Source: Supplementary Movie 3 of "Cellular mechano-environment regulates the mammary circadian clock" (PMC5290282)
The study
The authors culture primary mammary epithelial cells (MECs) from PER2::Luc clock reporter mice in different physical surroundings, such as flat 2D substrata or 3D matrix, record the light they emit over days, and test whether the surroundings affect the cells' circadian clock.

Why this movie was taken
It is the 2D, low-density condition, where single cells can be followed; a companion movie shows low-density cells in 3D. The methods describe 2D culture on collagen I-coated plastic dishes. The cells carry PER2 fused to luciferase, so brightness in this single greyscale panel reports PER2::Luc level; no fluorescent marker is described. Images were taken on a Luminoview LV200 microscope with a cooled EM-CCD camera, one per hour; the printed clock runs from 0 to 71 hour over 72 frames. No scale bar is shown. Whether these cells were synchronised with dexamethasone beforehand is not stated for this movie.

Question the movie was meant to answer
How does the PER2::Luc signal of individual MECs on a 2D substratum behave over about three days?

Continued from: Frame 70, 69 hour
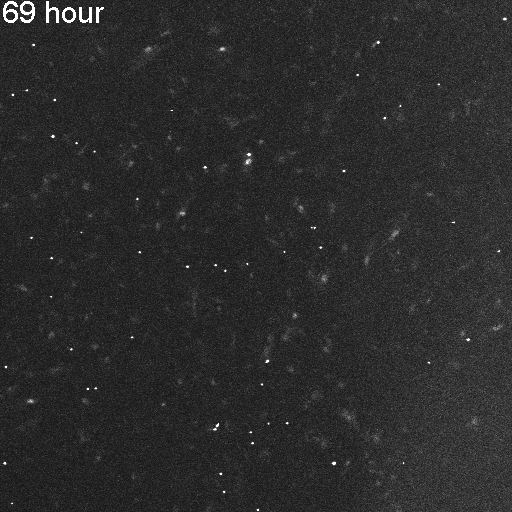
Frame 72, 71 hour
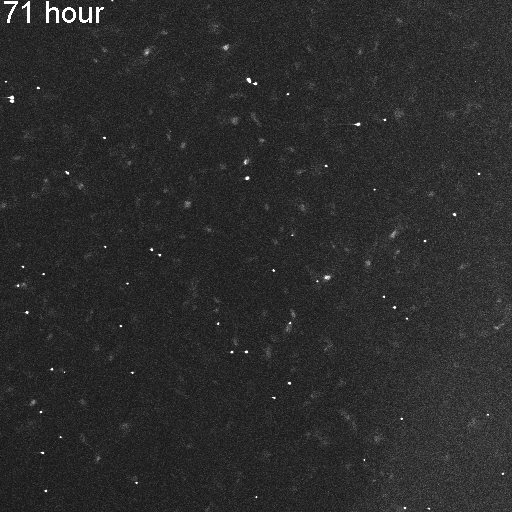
PER2::Luc in these cells stays in early, weak recovery as the movie ends, with a small gain in the upper half and none clear in the lower. *Per2* synthesis has probably only begun to outpace degradation, and the next crest would lie several hours beyond the recording.

The bright cell left of the centre that stood out through the third low now does the opposite: it loses about half its light from hour 69 to 71 while staying compact. Dilution is therefore unlikely, and PER2 degradation probably exceeds synthesis there, as in an out-of-phase clock, though focus could contribute.

Shape changes dominate elsewhere. Just below and to the left of the two elongated cells on the right, a diffuse cell brightens at hour 70 and tightens into a compact body by 71 with only a small gain in total light. Farther left, another cell lengthens at hour 70, then rounds up without gaining light, probably by retracting as it crawls. The lower of the two elongated cells also shortens, without clear brightening.

Across three days, three crests near hours 2, 26 and 51 and three lows near hours 13, 39 and 64 give a period of about 25 hours. The clocks on 2D are therefore self-sustained over this time but loosely aligned, and their shared swing weakens after the second crest.

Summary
Each mammary epithelial cell carries its own clock. From other work, CLOCK and BMAL1 drive *Per2*, PER and CRY proteins then repress it, and their degradation lets the cycle restart. PER2::Luc light follows the balance between PER2 synthesis and degradation. In this movie the population begins at a crest at hours 1 to 4, falls from hour 5 and reaches a low at hours 13 to 14. It returns to a crest of nearly the same height at hours 26 to 27, falls to a second low near hour 39, and rises to a third crest at hours 49 to 52 that is only about half as high. A third low follows at about hours 61 to 65, and only a slight recovery has begun when the movie ends at hour 71. The full rebounds argue against luciferin loss or failing health as the main cause of each fall, though not of the later loss of height. Individual cells peaked at different times within this shared cycle. They also crawled, stretched and rounded up on the collagen-coated plastic, changing their brightness within hours.

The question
Largely answered for the population. PER2::Luc in MECs on 2D rises and falls three times in about three days; crests and lows are 24 to 26 hours apart, a period of about 25 hours. Hours 2 to 13 (fall), 13 to 27 (rise), 39 (low), 50 (half-height crest) and 64 (low) show it best. Single-cell evidence is weaker but real: some cells change total light several-fold without a matching shape change. An upper cell rose about fourfold from hour 23 to 28 and fell by more than half from 31 to 34 while compact. I did not follow any one cell securely through all cycles. The authors' 3D movies, at high and at low density, also lose about half their crest height from one day to the next, so the decline is not peculiar to 2D. Their display scales cannot be compared with this one, so amplitude against 3D remains open here. In related work, MECs on collagen-coated plastic had clocks several times weaker than in 3D Matrigel (PMC5897718).

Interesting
1. Some cells run out of step. One below the upper cluster peaks at hours 17 to 19, about eight hours before the population. A cell close to the same place peaks at hours 42 to 43, and another a little farther up at about 63 to 68, near the shared lows. They may be one cell with a period near 24 hours, but the trail between peaks is too faint to be sure. Moderately sure of the phase difference. Dissociated fibroblasts oscillate independently, without detectable coupling (PMC3315561), and sparse MECs may too. Track cells with a constitutive nuclear marker, and compare densities.

2. Rounding and stretching change brightness within one or two hours, too fast to be mainly circadian. This is probably concentration or dilution of the same protein. An effect of cell tension on PER2 itself is speculative, although blocking myosin II raised *Bmal1* and other clock-regulator transcripts in 2D MECs within two hours (PMC5897718). Fairly sure of the association, unsure of the cause. Integrate light over each whole cell alongside a volume marker, then perturb contractility.

3. The third crest has about half the light of the first two, and about 200 distinct patches instead of about 300. Local peaks and lows also scatter more with each cycle, though fainter light adds to that scatter. In fibroblasts, population damping after a medium change came from desynchronising of undamped cells (PMC3315561). Desynchrony alone should raise the lows and keep the daily mean, but here the lows do not rise and the mean falls by about a quarter per day, so weaker cells, cell loss or luciferin loss probably adds to it. Sure of the drop, unsure of its cause. Fit single-cell amplitude and phase, replenish luciferin and score viability.

